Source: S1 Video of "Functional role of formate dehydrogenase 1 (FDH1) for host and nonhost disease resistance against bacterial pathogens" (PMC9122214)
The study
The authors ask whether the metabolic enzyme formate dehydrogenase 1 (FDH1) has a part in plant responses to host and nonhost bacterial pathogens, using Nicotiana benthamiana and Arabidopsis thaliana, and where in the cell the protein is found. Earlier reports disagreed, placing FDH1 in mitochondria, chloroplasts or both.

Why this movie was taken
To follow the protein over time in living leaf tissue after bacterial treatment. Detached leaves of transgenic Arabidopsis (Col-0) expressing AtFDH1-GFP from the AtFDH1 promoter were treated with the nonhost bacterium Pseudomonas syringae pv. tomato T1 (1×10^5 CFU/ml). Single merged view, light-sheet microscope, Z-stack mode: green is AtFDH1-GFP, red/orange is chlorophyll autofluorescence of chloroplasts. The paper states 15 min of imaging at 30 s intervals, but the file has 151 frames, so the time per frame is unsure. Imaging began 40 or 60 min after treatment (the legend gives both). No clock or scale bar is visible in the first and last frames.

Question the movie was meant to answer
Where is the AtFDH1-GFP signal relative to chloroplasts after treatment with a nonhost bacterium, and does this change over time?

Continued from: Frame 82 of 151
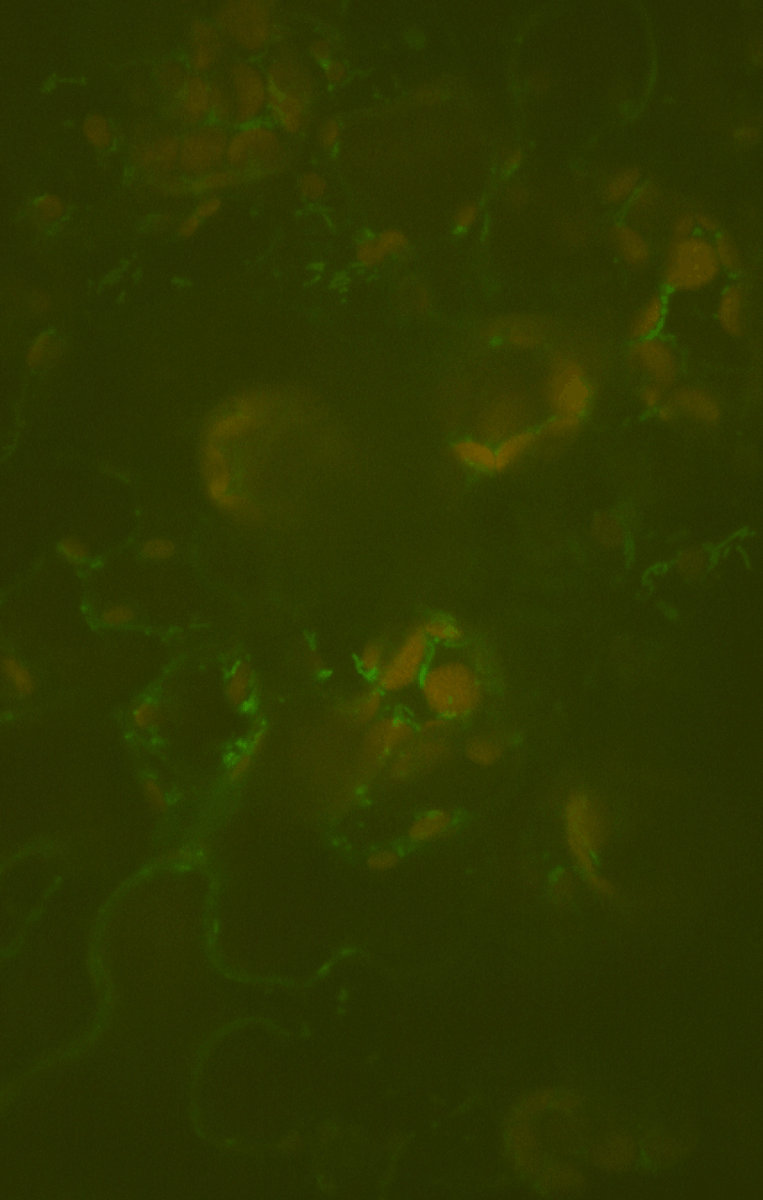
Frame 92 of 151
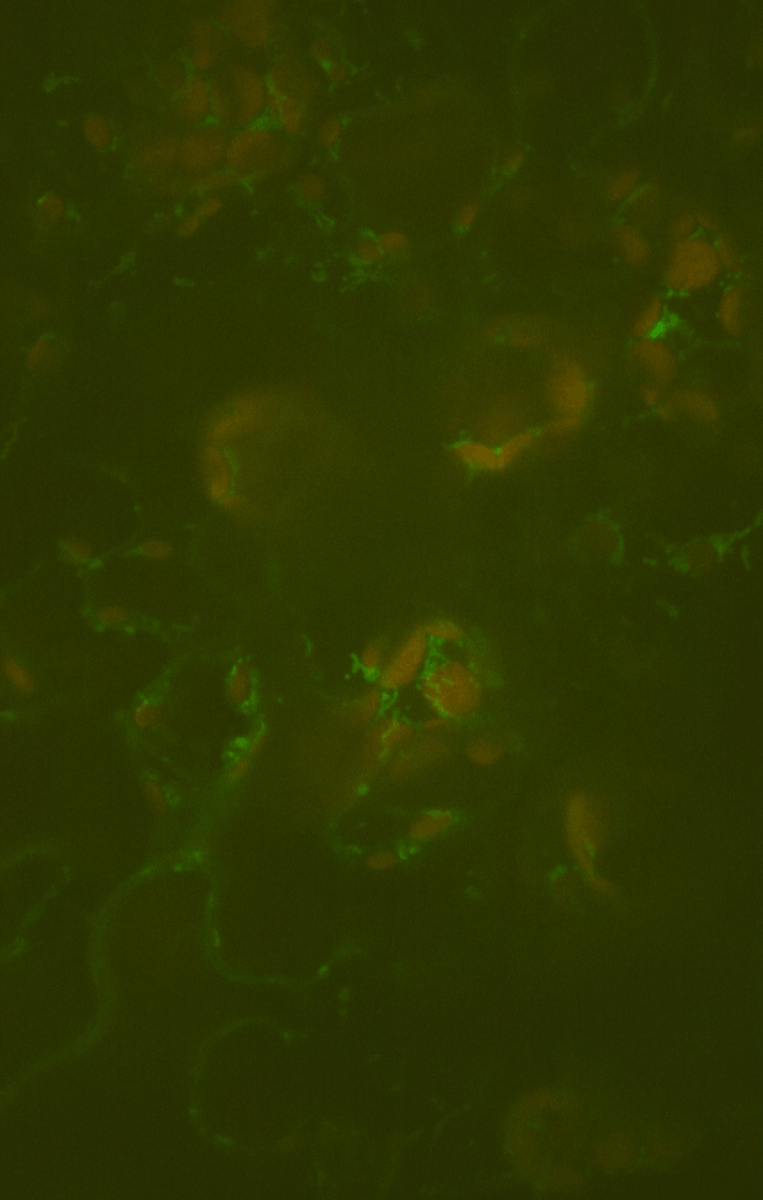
FDH1-GFP bodies in the ring-shaped mesophyll cell move from the gap onto the face of the round right-hand chloroplast, the closest approach to a chloroplast's centre in this interval. The rod between the two upper chloroplasts first thickens, then breaks into branched pieces along the round chloroplast's edge by mid-interval. Late on, fine curved threads spread over its face. The signal stays threadlike, with bare chlorophyll between the threads, so mitochondria draped over the surface explain it better than import into the stroma, which should give a more even fill. The outside clump remains as short branches around a compact centre.

In the upper-right cell, the strand along a chloroplast's inner edge draws together into a bright, wedge-shaped patch between chloroplasts, probably mitochondria bunching in a cytoplasmic pocket. To the right, loose rods bunch beside one chloroplast, and a partial rim becomes clearer around its neighbour.

Several contacts thus increase together again, but an earlier coincidence like this did not last. Without untreated leaf, a bacterial cause remains open.

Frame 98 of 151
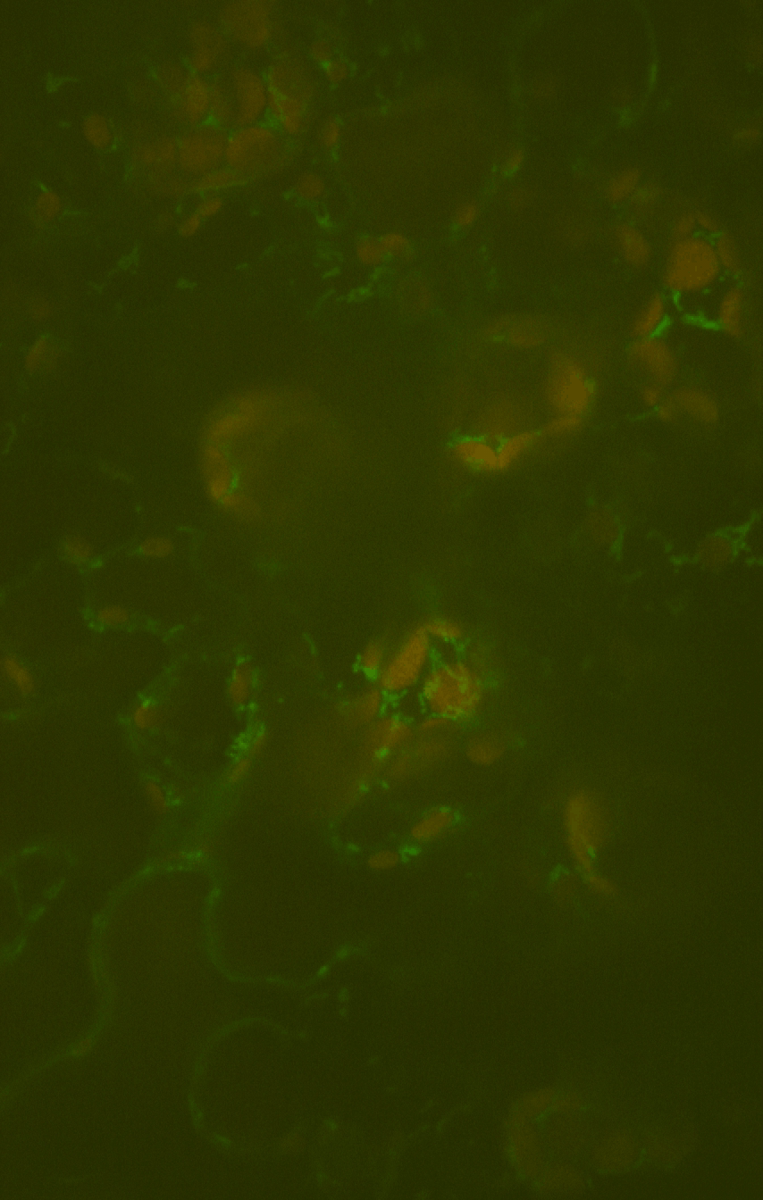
FDH1-GFP bodies in the upper-right mesophyll cell spread from one chloroplast pocket into a bridge between chloroplasts. The wedge-shaped patch sends an arm across the dark gap within the first few frames and reaches the chloroplast opposite. Late on, the arm partly separates from the patch, and an upward branch appears beside it. Mitochondria could do this by elongating or unbundling along actin. The patch loses less than half of what the arm gains, so it can be only part of the supply; other bodies probably arrive from nearby cytoplasm or from another depth.

In the cell above the ring, bodies bunch at one end of the lower chloroplasts, then flatten again along the inner edge, so that site is repeatedly reoccupied. To the right, a partial rim weakens by about a third. Its neighbour, a small chloroplast, shifts by about half its own diameter with FDH1-GFP bodies still attached, so not every chloroplast is held in place and contact can survive the move.

In the ring cell, threads remain over the round chloroplast without blending into an even fill, which supports surface-draped mitochondria. Contact is again gained at some sites and lost at others.

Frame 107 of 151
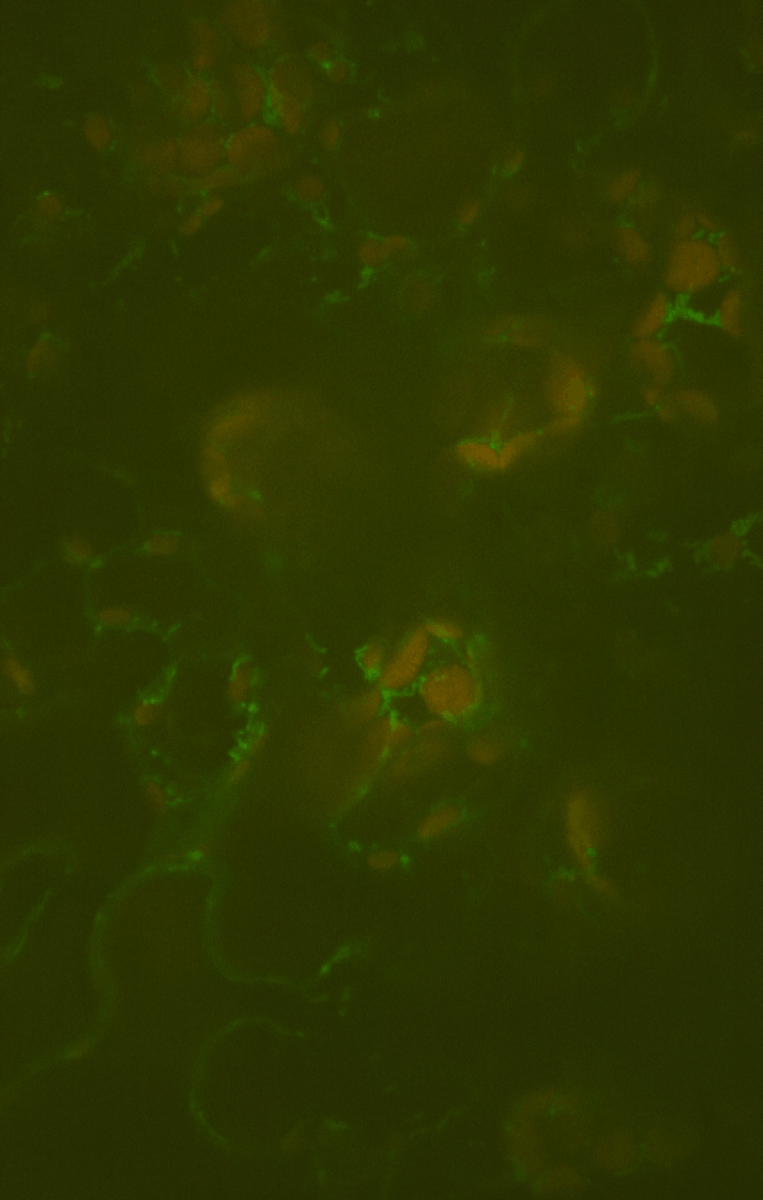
FDH1-GFP bodies leave the face of the round chloroplast in the ring-shaped mesophyll cell, supporting the view that the signal there was on its surface. The threads first thicken into a patch near the lower edge, covering about a quarter of the face around frame 101. They then mostly disappear, leaving a nearly bare chlorophyll disc with a few flecks and signal along its outer side. Imported protein would not be expected to clear this fast; mitochondria sliding off, or out of the imaged depth, would.

The ring's outside clump opens into a thin, angular outline around a small chloroplast, so this long-lasting site may be anchored by that chloroplast, though confinement remains possible.

In the cell above, the strand along the lower chloroplasts shortens to a bunch near their junction, and a faint projection then extends into the cell, probably along a cytoplasmic strand. In the upper-right cell, the arm thickens into a continuous bridge as the patch beside it thins, consistent with continued redistribution. To the right, the small chloroplast moves a further third of its diameter with bodies along its sides. Contacts still turn over without a net move to chloroplasts.

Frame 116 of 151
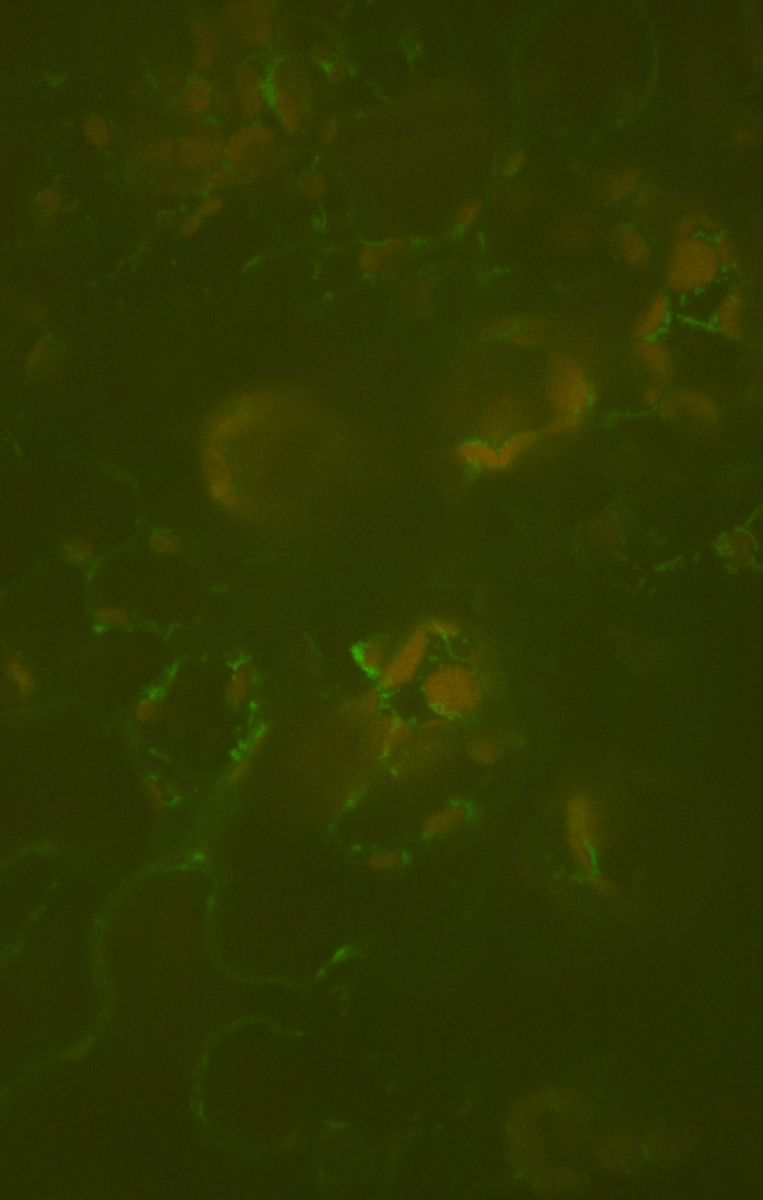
FDH1-GFP bodies in the upper-right mesophyll cell separate into two groups: the thick bridge thins into a straight rod across the gap, and a break opens between it and the signal lining the left chloroplast. Mitochondria could do this by dividing or by sliding apart along actin; the rod's straightness fits a track, though none is labelled.

In the cell above the ring, the projection shrinks to a detached piece and is gone by mid-interval, while signal spreads along the inner edge of the two chloroplasts, so bodies probably withdrew to that often-used site, unless they left the imaged depth. To the right, the travelling small chloroplast moves another third of its diameter as bodies close around it into a beaded coat. A file trailing behind it stays largely in place and loses its connection, so it delivers few bodies at most; the coat probably forms from bodies already attached.

In the ring cell, the round chloroplast's face stays largely bare, apart from a thread along its lower edge, while small rods appear between it and the upper chloroplasts. The outside clump thickens against its small chloroplast, strengthening the case for anchoring there without excluding confinement. Chloroplast interiors still do not fill.

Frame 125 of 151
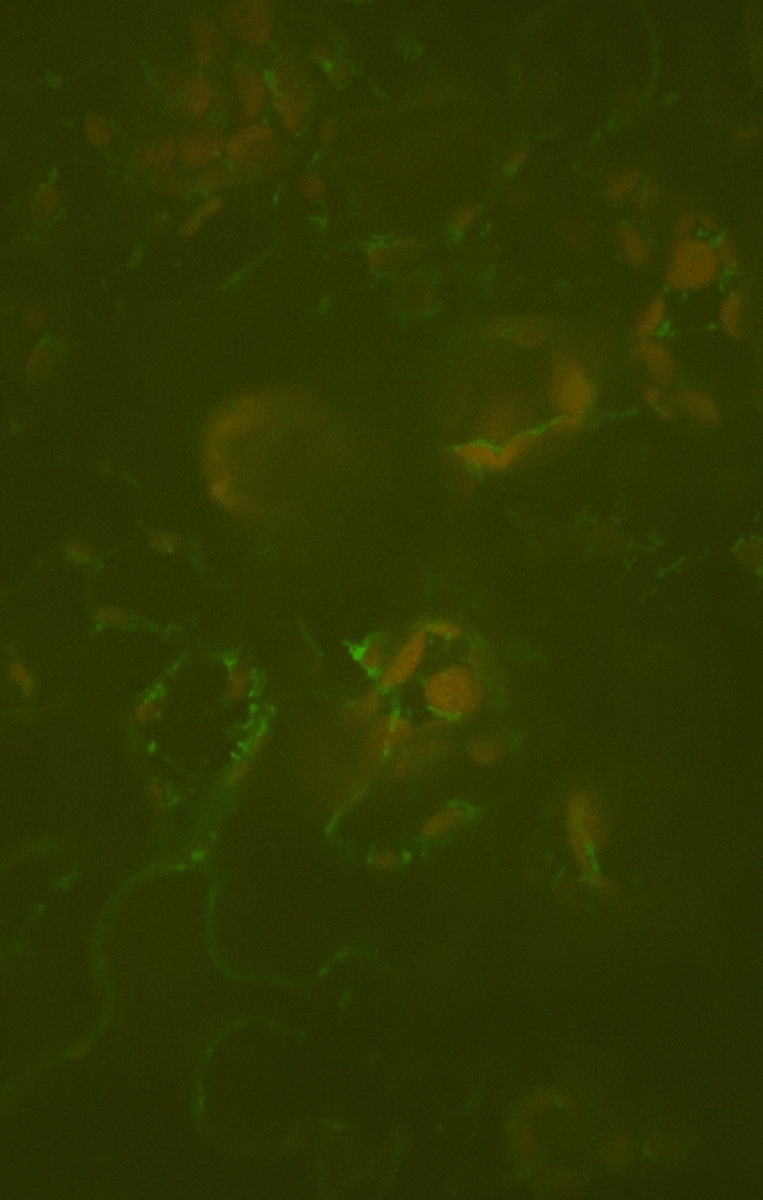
FDH1-GFP bodies in the mesophyll cell above the ring extend along the inner edges of its chloroplasts, turning a patch on the left one into a nearly continuous line. It lengthens rightward throughout the interval and reaches the large right-hand chloroplast only at the end, so this often-used site now has its most extensive contact in several intervals. Mitochondria filing along a cytoplasmic lane, or elongating, would produce this; import would not leave so sharp a line.

In the upper-right cell, the straight rod disappears early, signal collects beside the left chloroplast, and a thinner thread then recrosses the gap before becoming broken. Such rapid reuse of the same route suggests a persistent cytoplasmic strand, although bodies may also shift in depth. Nearby, the small coated chloroplast moves at least another half-diameter and keeps most of its coat.

In the ring cell, the rods above the round chloroplast break into dots and then briefly line the cell's outer edge, while signal gathers along that chloroplast's lower rim. The outside clump grows pointed projections but keeps its base on the small chloroplast, supporting anchoring of some members. Chloroplast interiors remain unfilled.

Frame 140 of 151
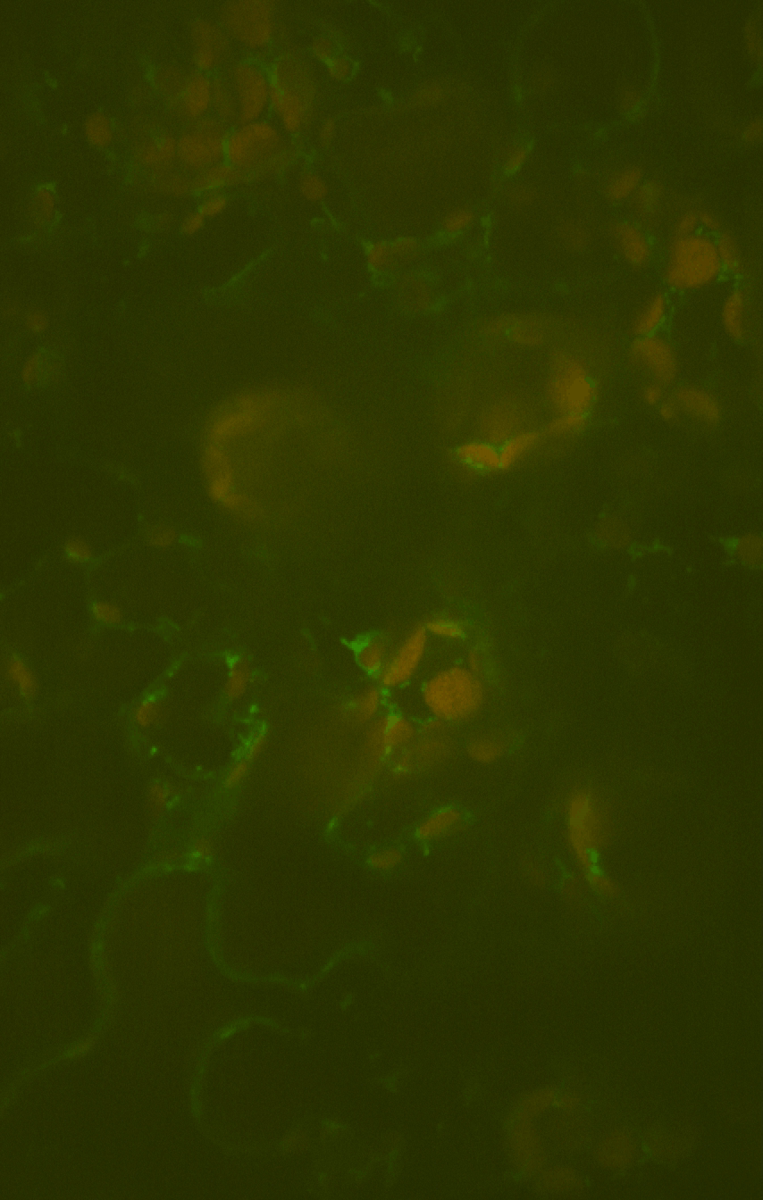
FDH1-GFP bodies in the mesophyll cell above the ring quickly give up the long contact they had just built, so that line was another passing arrangement. It breaks up within a few frames and its right half clears, leaving pieces that hug both edges of the left chloroplast and the notch beside it. The thread leading away from the right chloroplast curls, shortens and is almost gone. Mitochondria could be retracting to a favoured site, or leaving the imaged depth.

In the upper-right cell, the thread thickens into a branched bridge, gathers by mid-interval as a bright strip along the left chloroplast's inner edge, then thins to fine strands. A gain and loss this fast fits bunching and dispersal of existing organelles better than new protein.

In the ring cell, signal leaves the round chloroplast's lower rim while bodies collect at the junction to its left. The outside clump extends an arm, then cups its small chloroplast more closely, adding to the case for anchoring there. Chloroplast interiors still do not fill.

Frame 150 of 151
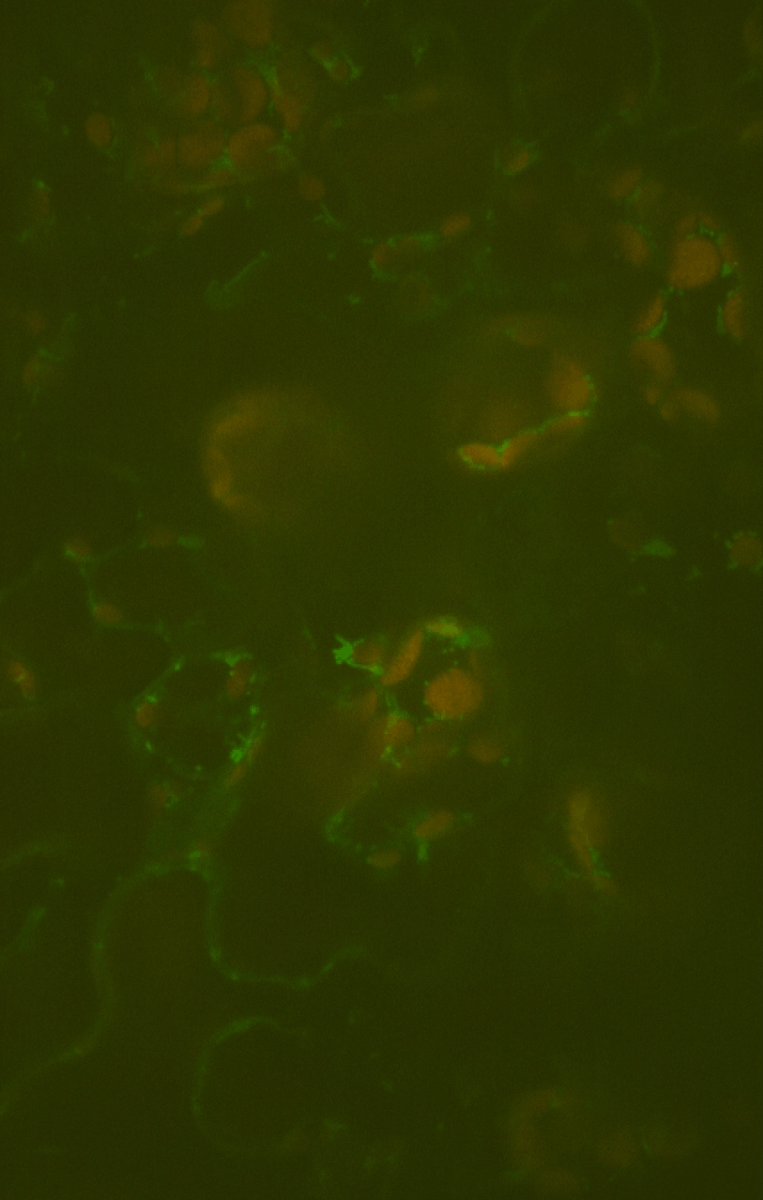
FDH1-GFP bodies in the ring-shaped mesophyll cell pull most of the outside clump off its small chloroplast. The cup opens early, then gathers into a star-like cluster on the chloroplast's outer side, joined by a thin thread along its lower edge. Mitochondria bunching while one stays stretched along the surface would look like this. It weakens my case for anchoring by that chloroplast, since the site persists with little contact. The junction beside the round chloroplast thins to a thread, then opens into a loop, while signal grows at the uppermost chloroplast. Blurred overlap there probably comes from bodies above or below it, though some signal inside cannot be excluded.

In the cell above, the lost long contact is rebuilt late as a sharp line along the chloroplasts' inner edges, so this is a recurring route or docking site.

To the end, FDH1-GFP stays mainly in mobile, mitochondria-like bodies that repeatedly meet chloroplasts, without general filling of their interiors. Whether bacteria increase these contacts needs an untreated leaf and a mitochondrial marker.

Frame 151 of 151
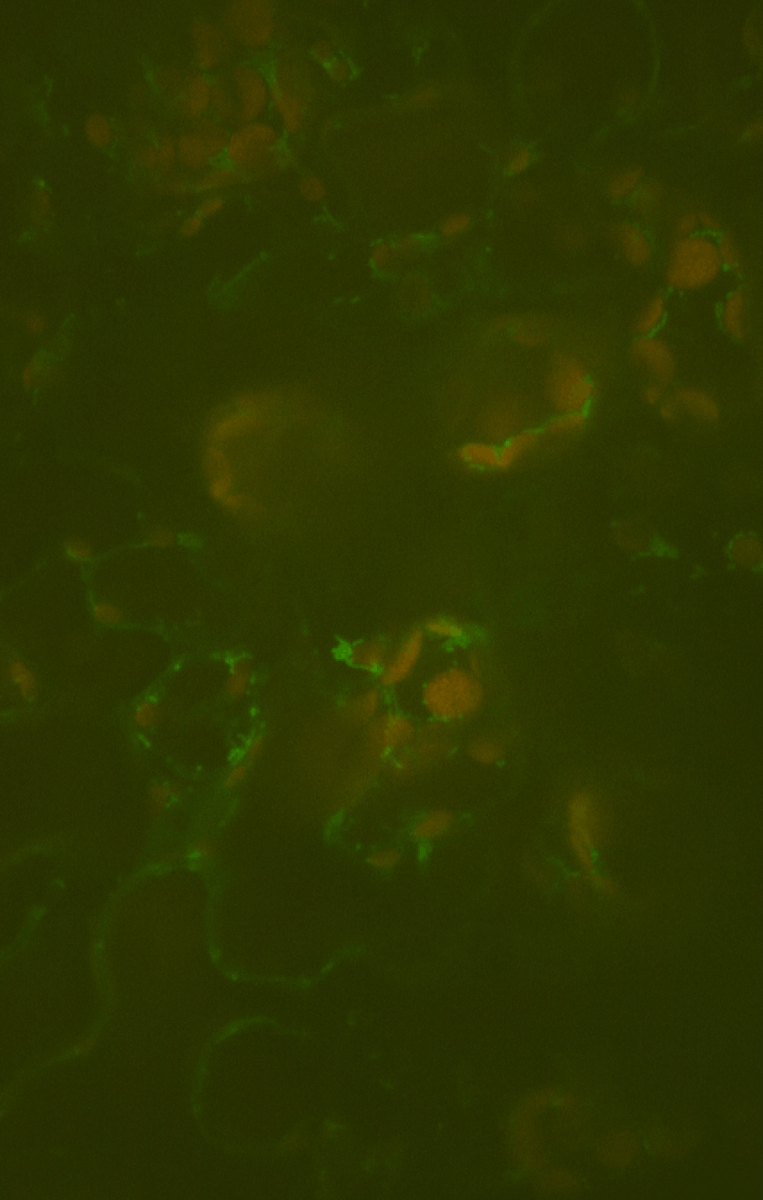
FDH1-GFP bodies change no more than usual in this single-frame step, and the uppermost chloroplast of the ring-shaped mesophyll cell gives a weak check on the overlap I could not resolve. The bright signal over its middle weakens and shifts to one end, while a larger patch spreads just below, toward the gap. The rest of the chloroplast still carries a faint blend. Stromal protein would not be expected to shift so quickly, so mitochondria passing over or under the chloroplast are the likelier source. The change is small, however, and one frame is thin evidence, to which a slight focus change could contribute.

The star-like cluster and its thread hold their form beside the small chloroplast, and the loop at the junction remains. In the cell above, the line still follows the chloroplasts' inner edges. Contacts therefore outlast one frame even though many dissolve over longer intervals, and the movie ends without general filling of chloroplast interiors.

